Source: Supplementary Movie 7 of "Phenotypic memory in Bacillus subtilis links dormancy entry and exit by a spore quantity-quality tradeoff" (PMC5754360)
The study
The authors follow single B. subtilis cells by time-lapse microscopy through starvation and a later nutrient upshift, and ask whether the history of spore formation is related to how spores respond to nutrients.

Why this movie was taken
It tests altered sporulation signalling. A strain with the histidine kinase KinA, an activator of the sporulation phosphorelay, under an IPTG-inducible promoter (label "KinA") is co-cultured on an agarose pad of sporulation medium with a wild-type reporter strain (label "WT"). IPTG is in the pad; the dose for this movie is not stated. Grey is bright-field. Red is mCherry from the rapA promoter, carried by the WT reporter strain; RapA inhibits sporulation signalling. Single panel; other microcolonies may enter the view unlabelled. L-alanine is added after about 90 h of starvation and imaging continues for about 12 h. Frames about 20 min apart; printed clock in hours, from about 3 h 40 min to 103 h. Scale bar 5 µm.

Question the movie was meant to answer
How do the KinA and WT microcolonies compare in growth, timing and number of spores formed, and response of the spores to L-alanine?

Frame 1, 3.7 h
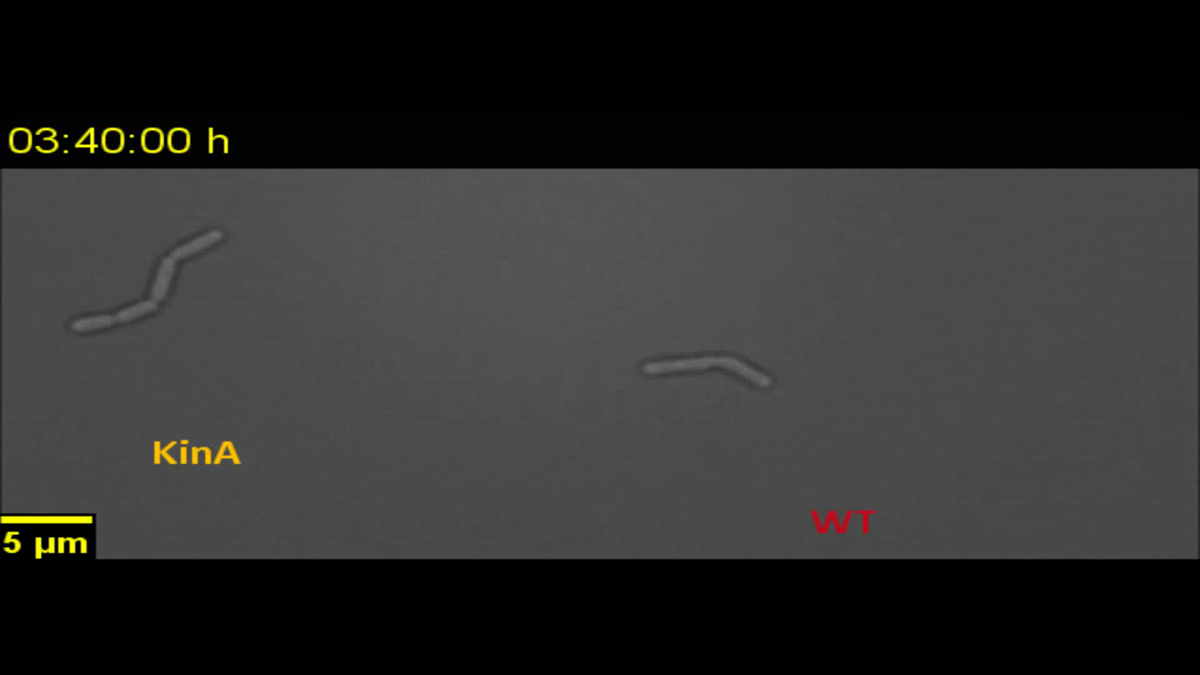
Bacillus subtilis meets starvation by passing phosphate from sensor kinases, chiefly KinA, through Spo0F and Spo0B to the master regulator Spo0A. Once Spo0A~P is high enough, a cell divides asymmetrically, the mother cell engulfs the forespore, and a dormant, refractile spore is built and released. RapA opposes this by dephosphorylating Spo0F~P, so mCherry from the rapA promoter in the WT strain reports transcription of a brake on sporulation, not sporulation itself. Inducing KinA should push phosphate into the relay, probably bringing sporulation forward and cutting growth short. Sharing one pad exposes both strains to similar starvation and later to the same L-alanine, which in B. subtilis acts mainly through the GerA receptor to trigger germination.

At 3.7 h both founders are still vegetative. The KinA lineage is a bent chain of about four short rods, still joined end to end as is usual when daughter cells have not yet separated after septation. The chain nearest the WT label has about two or three rods. Neither contains a refractile forespore, though early Spo0A activation would be invisible in bright-field. No mCherry is detectable, so rapA promoter activity is low or not yet reported, and the WT identity of that second chain rests on the label alone.

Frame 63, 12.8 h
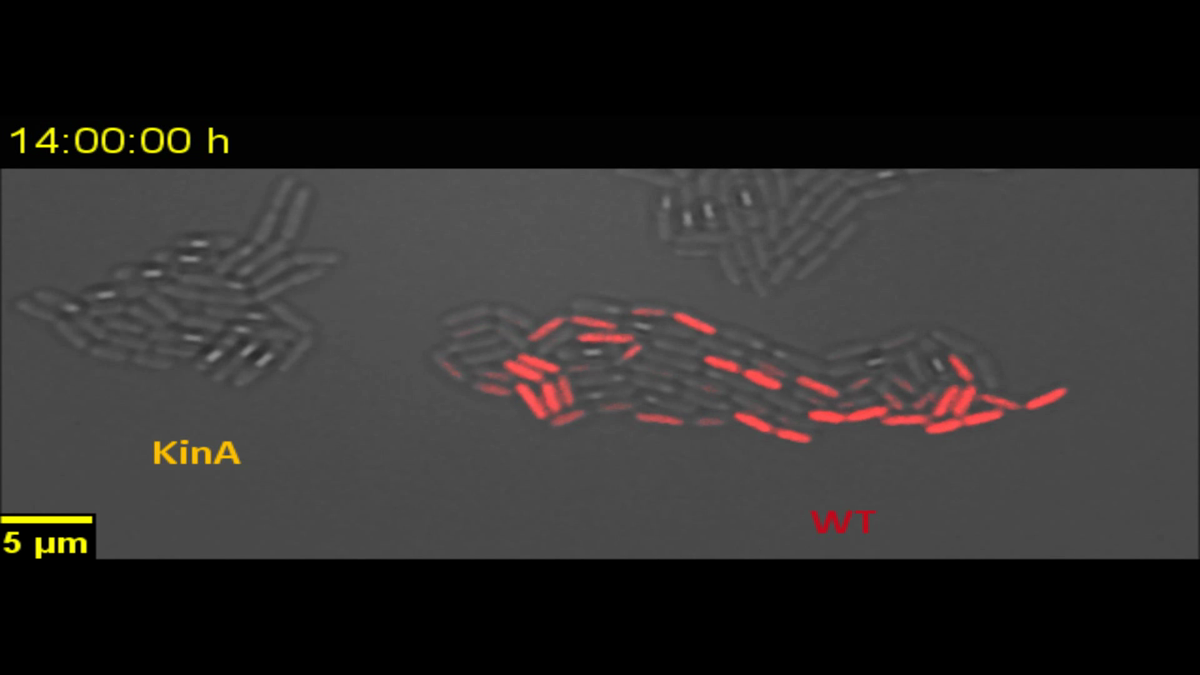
The KinA cells enter sporulation first and from a smaller colony, as expected if extra kinase fills the phosphorelay early. Both lineages divide into packed microcolonies, fast until about 10 h. The KinA colony then stops expanding by about 11 h, whereas WT still gains roughly a fifth in area between 10:20 and 14:00, probably as the last nutrients run down. A refractile forespore appears in the KinA colony at about 9 h, and about a dozen are visible by 14 h. WT, with more cells, shows none at 10:20, two at 11:00, four at 11:40 and somewhat fewer than ten by 14 h, so it lags KinA by about two hours. Refractility comes late, so these cells committed earlier.

From about 11:00 WT cells begin to report rapA transcription, which confirms their identity, and by 12:20 mCherry is strong in only some of them, often adjacent cells that may be kin. The promoter is known to respond to quorum sensing through ComA. WT forespores lie mostly in mCherry-dim cells, consistent with RapA draining the relay in bright ones, though this is only a correlation. The unlabelled neighbouring colony never shows mCherry, so it is probably KinA too; its visible part sporulates from about 11:00, which alone would not separate the strains.

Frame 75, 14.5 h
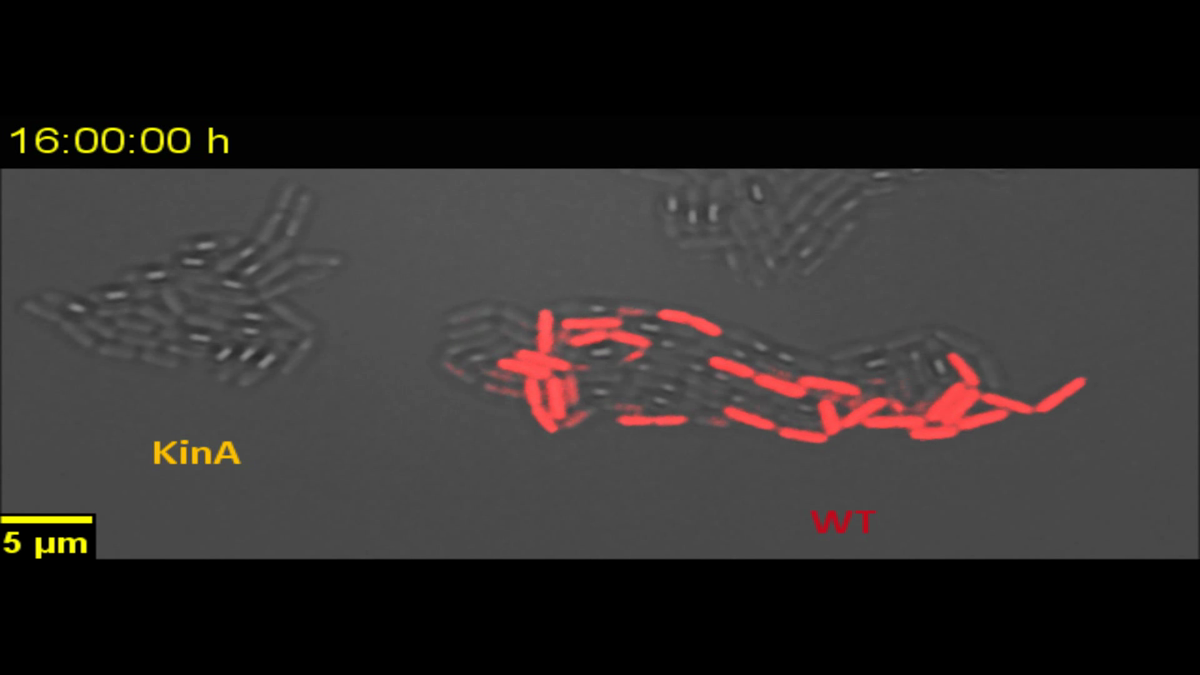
The WT lineage is splitting into two fates. Between 14 and 16 h on the clock, its mCherry-dim cells gain forespores, going from fewer than ten to about eighteen, mainly in the colony interior. The rapA-bright cells brighten further, show no refractile forespores, and several lengthen. Some kink near the middle, probably as they divide, and the bright group at the end nearest KinA swings and crowds as its members push on one another. A rapA-expressing minority thus keeps growing slowly after most of the colony has stopped.

RapA probably keeps Spo0A~P below the sporulation threshold in these cells, though promoter activity could also simply mark cells that are still growing. Their nutrient source is unknown.

The KinA colony adds only a few forespores and barely expands, consistent with early commitment, yet many of its cells remain without one. Forespores look duller from 15:40 in every colony because bright-field contrast fell, so this is not loss of refractility.

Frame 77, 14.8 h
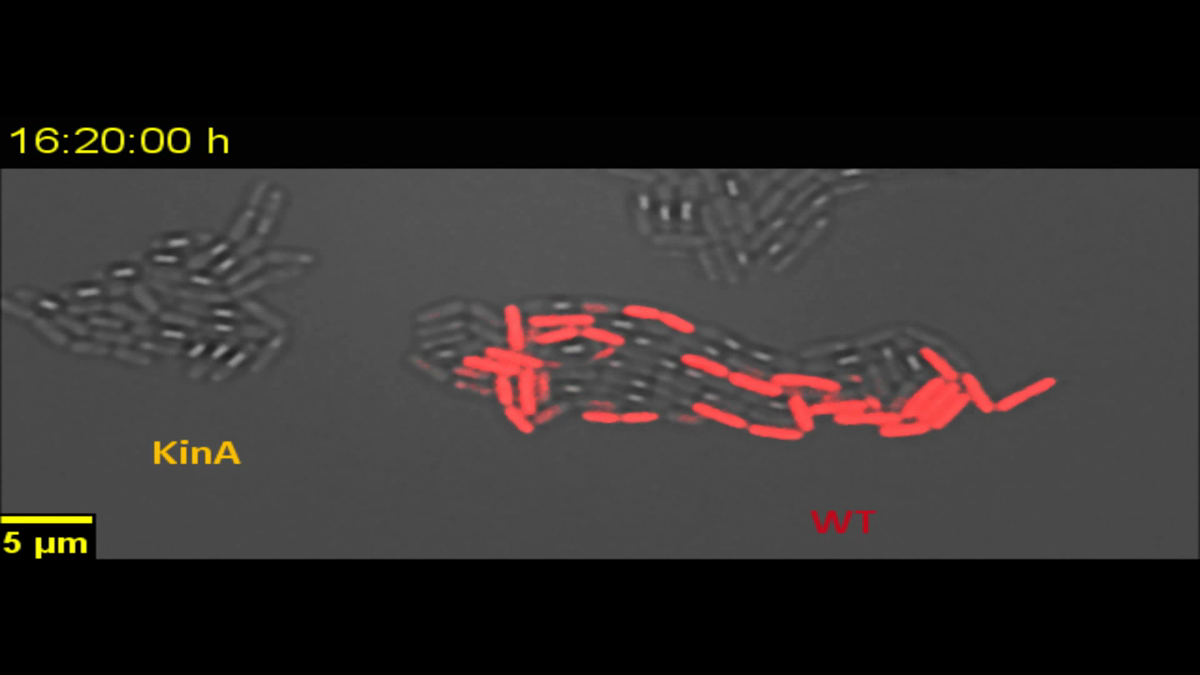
The rapA-expressing WT cells keep elongating while the cells around them mature as sporangia, so the split in fate holds. Over these 20 minutes, several bright rods and pairs along the upper and lower edges lengthen by roughly a tenth, although saturated mCherry blurs their ends. A forespore-bearing neighbour near the upper edge is carried farther from the one beside it, probably pushed by this growth. At the far end, away from KinA, the middle cell of the outermost bright chain swings to a steeper angle. This suggests that its links to its neighbours are flexing or loosening as the cells separate.

No bright cell shows a forespore, though strong mCherry could hide an early one. WT forespores look crisper mostly because focus improved, and I see no clear new ones. The KinA colony shows neither obvious growth nor new forespores: its many cells without one remain undecided, arrested or at a stage bright-field cannot reveal. The leftward shift of all three colonies together is stage drift.

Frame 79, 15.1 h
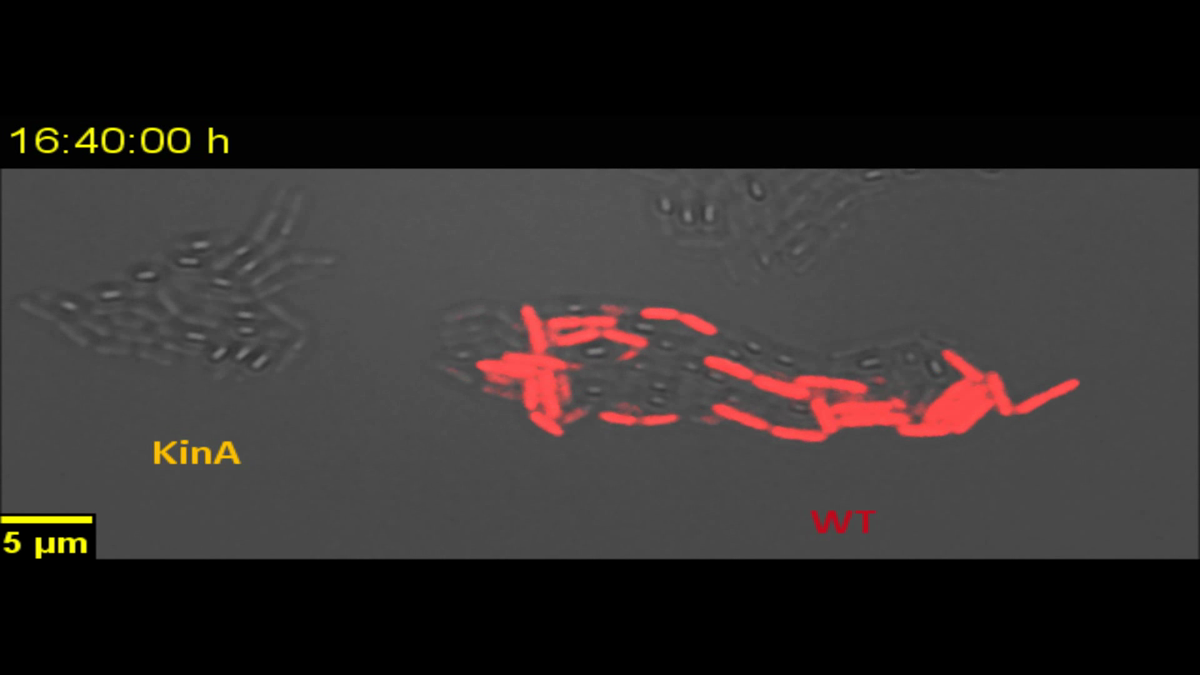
The rapA-expressing WT cells are still in the vegetative cycle, and at least one seems to have reached division. A long bright rod beside the crowded left-hand cluster now has a notch near its middle, where a septum is probably separating two daughters. The image is softer in this frame, which would tend to fill a notch rather than create one. Bright pairs along both edges lengthen by only about 4-8%, partly blur, so growth is slow at best. The upright rod on that cluster tilts further, and the middle cell of the outermost chain steepens again, probably as growing neighbours push and septal links flex.

Sporangia show no clear progress. The same WT forespores persist and I find no convincing new ones in any colony. Mother-cell outlines fade, but cells without forespores fade equally in all three colonies, so this is a focus change rather than mother-cell lysis. The KinA colony remains arrested in size.

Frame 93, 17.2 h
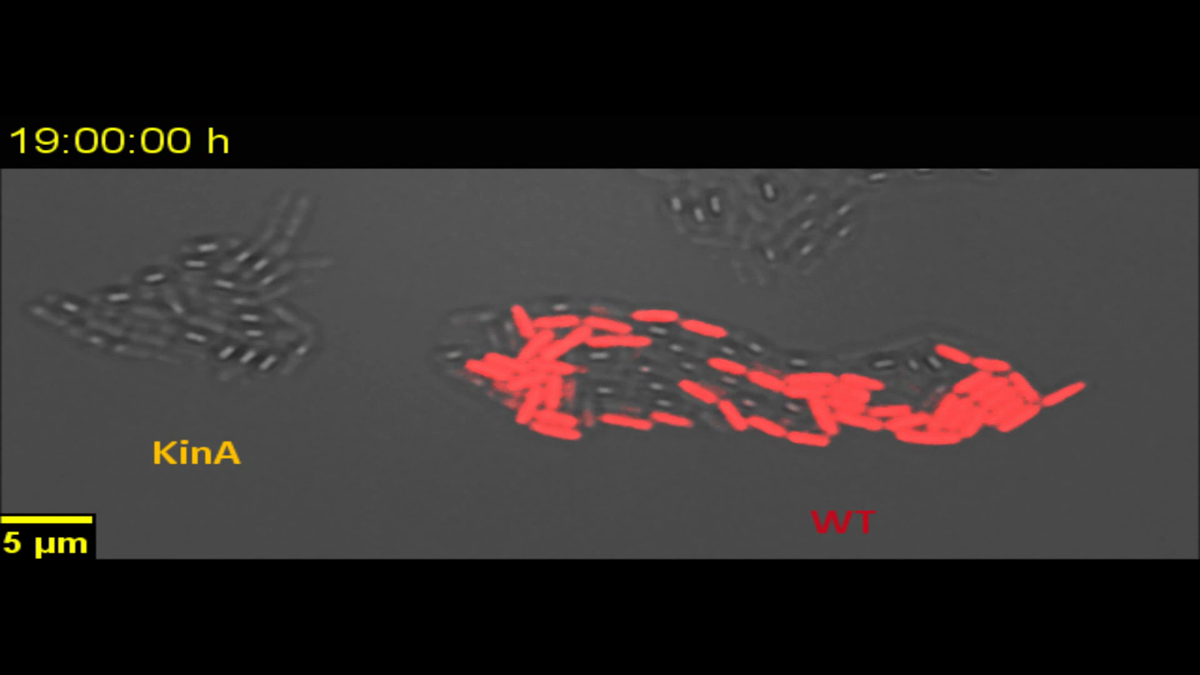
The rapA-expressing WT cells are growing and dividing, so this fate is a continuing vegetative cycle. At the end away from KinA, the long bright rod on the upper edge lengthens by about a third and becomes two rods. Rods in the interior and along the lower edge also split, mostly by 17:40 to 18:20, leaving shorter cells. This growth is clearer than my "slow at best" suggested. The colony barely gets longer, because daughters pack side by side: the middle cell of the outermost chain appears to divide, and its parts fold against the cluster, probably as septal links bend under pushing neighbours.

Next to that cluster, a dim cell gains a refractile forespore by about 18:20. Its faint mCherry may mean modest rapA expression still permits sporulation, but light from bright neighbours could tint it. Bright cells still show none.

KinA gains at most a few forespores and no obvious area. Its outlines, like those of dim WT cells, return at 17:00, confirming that the earlier fading was focus, not lysis.

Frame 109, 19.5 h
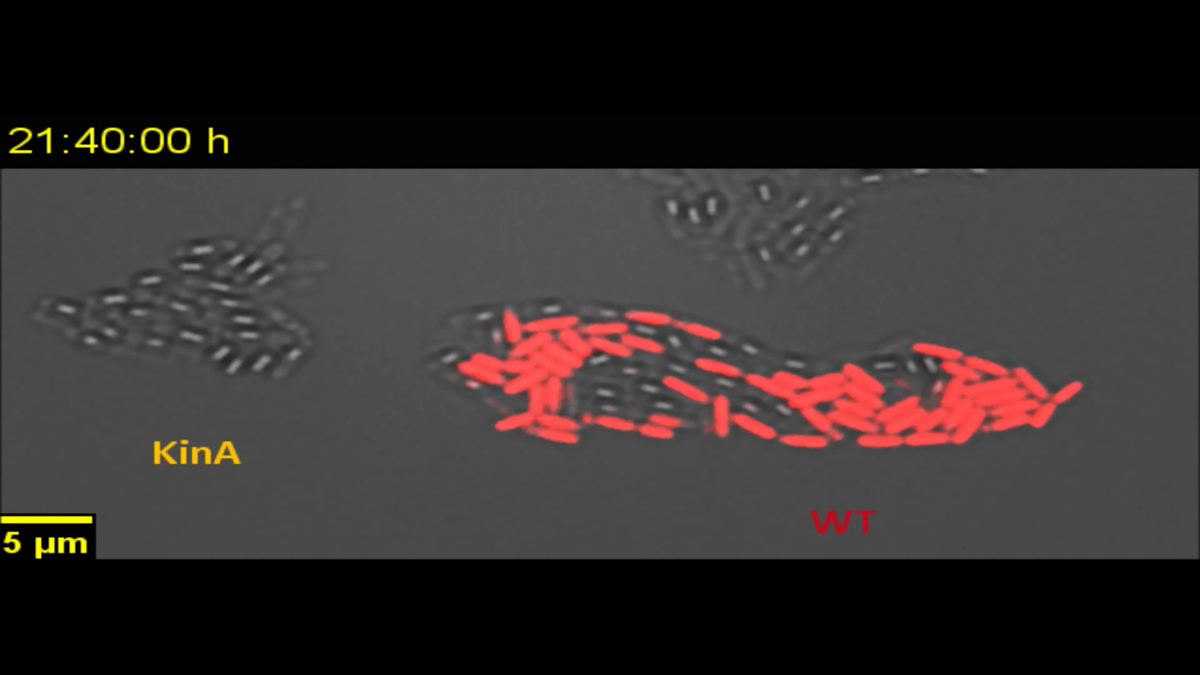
The rapA-expressing WT cells keep cycling as their sporangial siblings mature. In the cluster away from KinA, a long rod on the lower edge elongates, constricts by 20:20 and is two rods by 21:00. By 21:40 the pair spans roughly half again the original length, so doubling probably takes several hours. Neighbouring rods slide and pivot, and a lower-edge rod near mid-colony swings upright, probably because growing cells push each other against a colony that barely lengthens.

The faintly labelled sporangium beside that cluster strengthens my earlier suggestion that some rapA-expressing cells sporulate. Its forespore grows brighter and stays tinted, while its mother cell loses most of its tint. The forespore probably retains mCherry made earlier, though stray light could contribute. Strongly bright cells still show no forespore.

KinA cells look still committed rather than growing: their forespores sharpen and a few more become distinct, partly through focus. Some mother-cell outlines fade, but so do forespore-free cells, so lysis is unproven.

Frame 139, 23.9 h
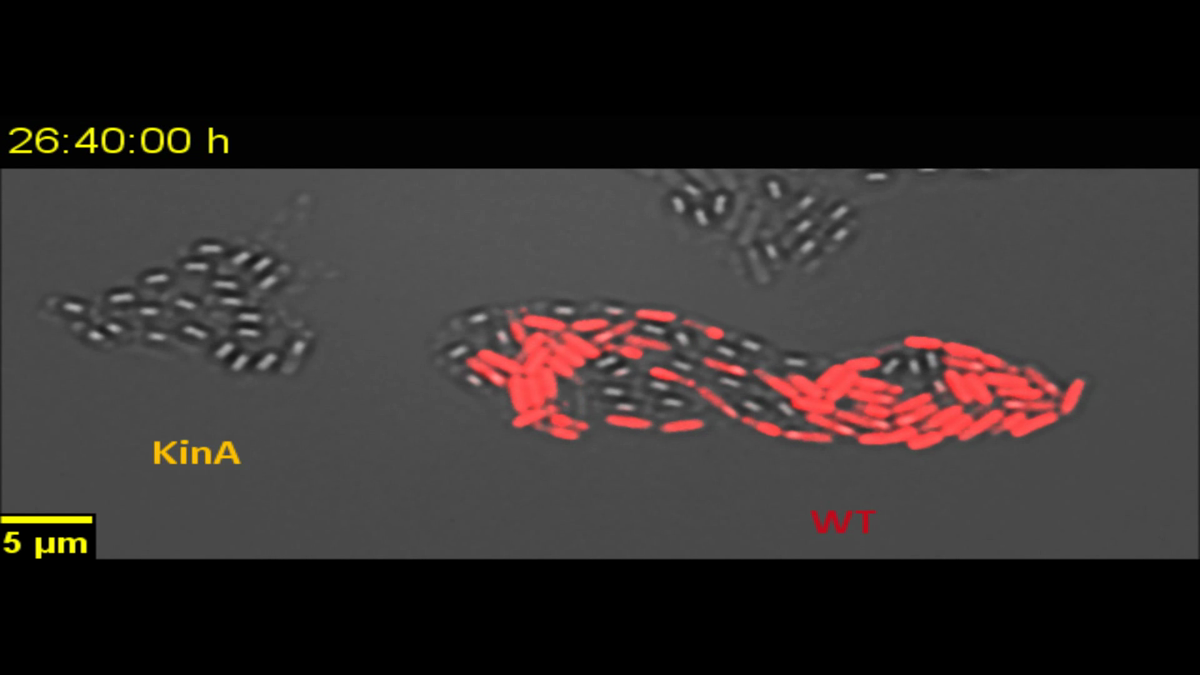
The rapA-expressing WT population is changing from mostly dividing to sporulating late or dying. One long rod on the upper edge of the cluster nearest KinA still elongates and becomes two by 24:20. But forespores now form inside strongly mCherry-positive cells: a pale refractile body appears in a lower-edge rod of the cluster away from KinA by about 23:20, and by 26:40 about ten such cells have one, along that lower edge and interior, at the outer end, and in mid-colony rods whose mCherry narrows and dims around it. WT thus rises from about 25 to about 35 refractile forespores after a pause of some two to three hours. This suggests RapA delays sporulation rather than blocking it, presumably until Spo0A~P passes threshold, though rapA expression may only mark late-committing cells.

Other bright cells are lost. A small lower-edge cell mid-colony shortens, breaks into faint patches and is gone by 25:40, probably through lysis. Another on the upper edge keeps a compact bright end from 24:20 while the rest dims, with no refractile body, so local collapse is likelier than sporulation.

The KinA colony probably is losing its forespore-free cells and mother cells. Its protruding chain shrinks to faint remnants by 23:20 and stays faint at 26:40, although forespores and the neighbouring colony's vegetative outlines are sharp, so focus alone does not explain it. Its spore number has not risen.

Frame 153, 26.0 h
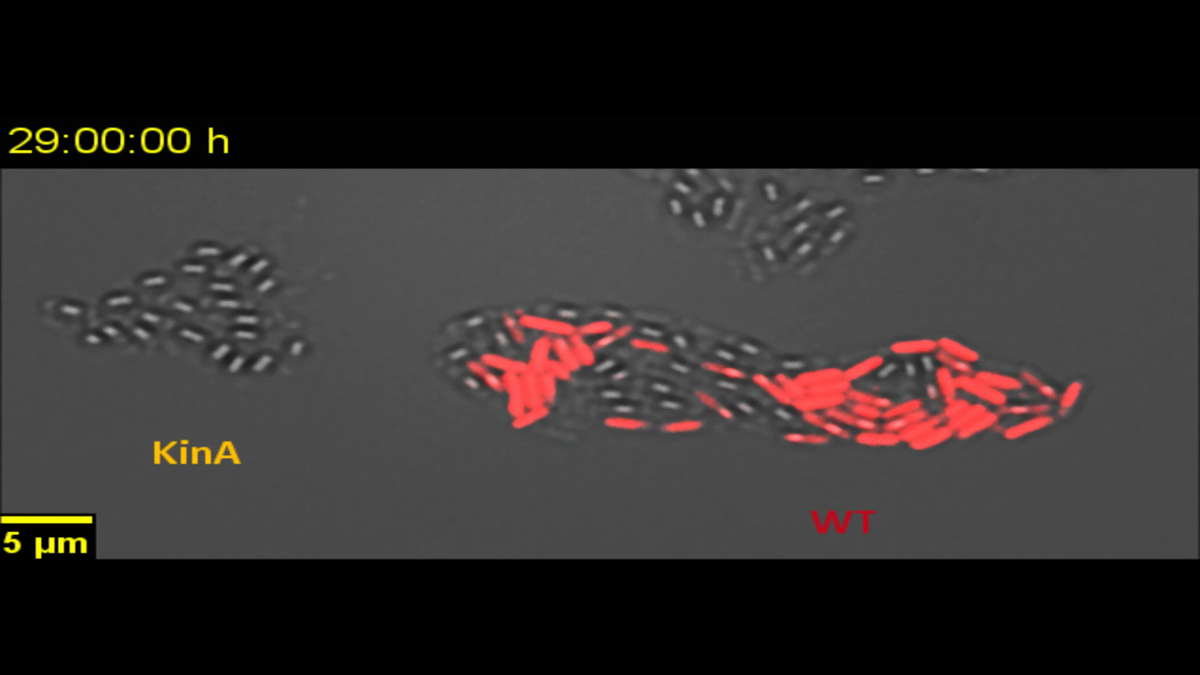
The rapA-expressing WT cells keep leaving vegetative growth by two routes, late sporulation and lysis. In the cluster away from KinA, many mCherry-positive cells contain pale, refractile bodies that persist and sharpen from 26:40 to 29:00, most clearly in its interior and lower edge. The wave is slowing, with about three more added and WT now near 38. Mother cells around them still hold bright mCherry, so rapA expression had been high in cells that then passed the sporulation threshold.

Other cells lose mCherry without leaving a visible spore. On the cluster nearest KinA, lower-edge cells fade to faint outlines by 28:20, and an upper-edge rod still bright at 28:40 is gone at 29:00. Such abrupt loss of a stable protein suggests envelope rupture. A few rods still elongate slightly, including one on the upper edge.

KinA forespores persist while a remaining mother cell at the colony's near edge shrinks around its spore, probably through lysis. The unlabelled colony also loses forespore-free outlines.

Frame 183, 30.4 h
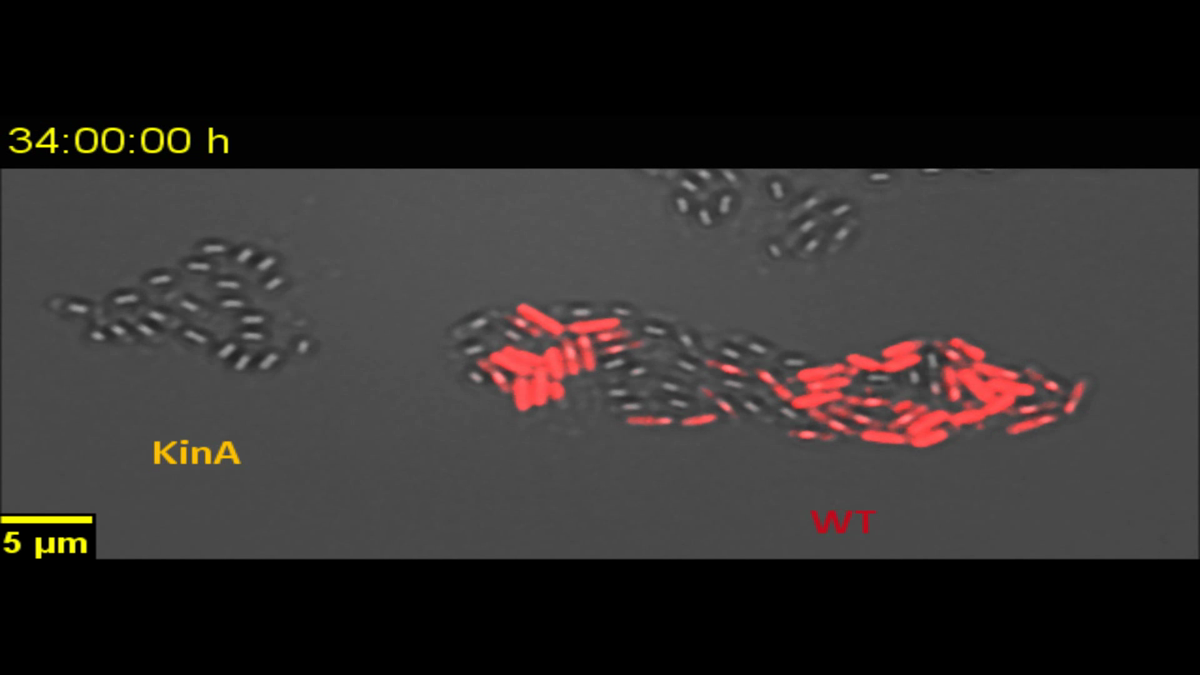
The WT colony's rapA-expressing cells keep dividing slowly while more of them leave the cycle as late sporangia. In the cluster away from KinA, one upper-edge rod lengthens by about half up to 33:00 and is two offset daughters at 34:00. As it grows, the forespore beneath it is turned nearly flat, probably pushed by the rod.

In the interior and along the lower edge, pale refractile bodies become distinct while the surrounding mCherry narrows and weakens. This strengthens the case for delayed sporulation: the mother cells are probably ceasing rapA expression or deteriorating as their spores mature.

Others leave without a spore. An mCherry-positive rod next to the cluster nearest KinA is gone by 29:40, probably lysed, whereas a short interior cell shrinks over hours into faint patches, so its death, or its loss of mCherry, is gradual.

KinA forespores persist with no convincing gain and no growth, so its spore number is probably near its final value while WT's may still rise.

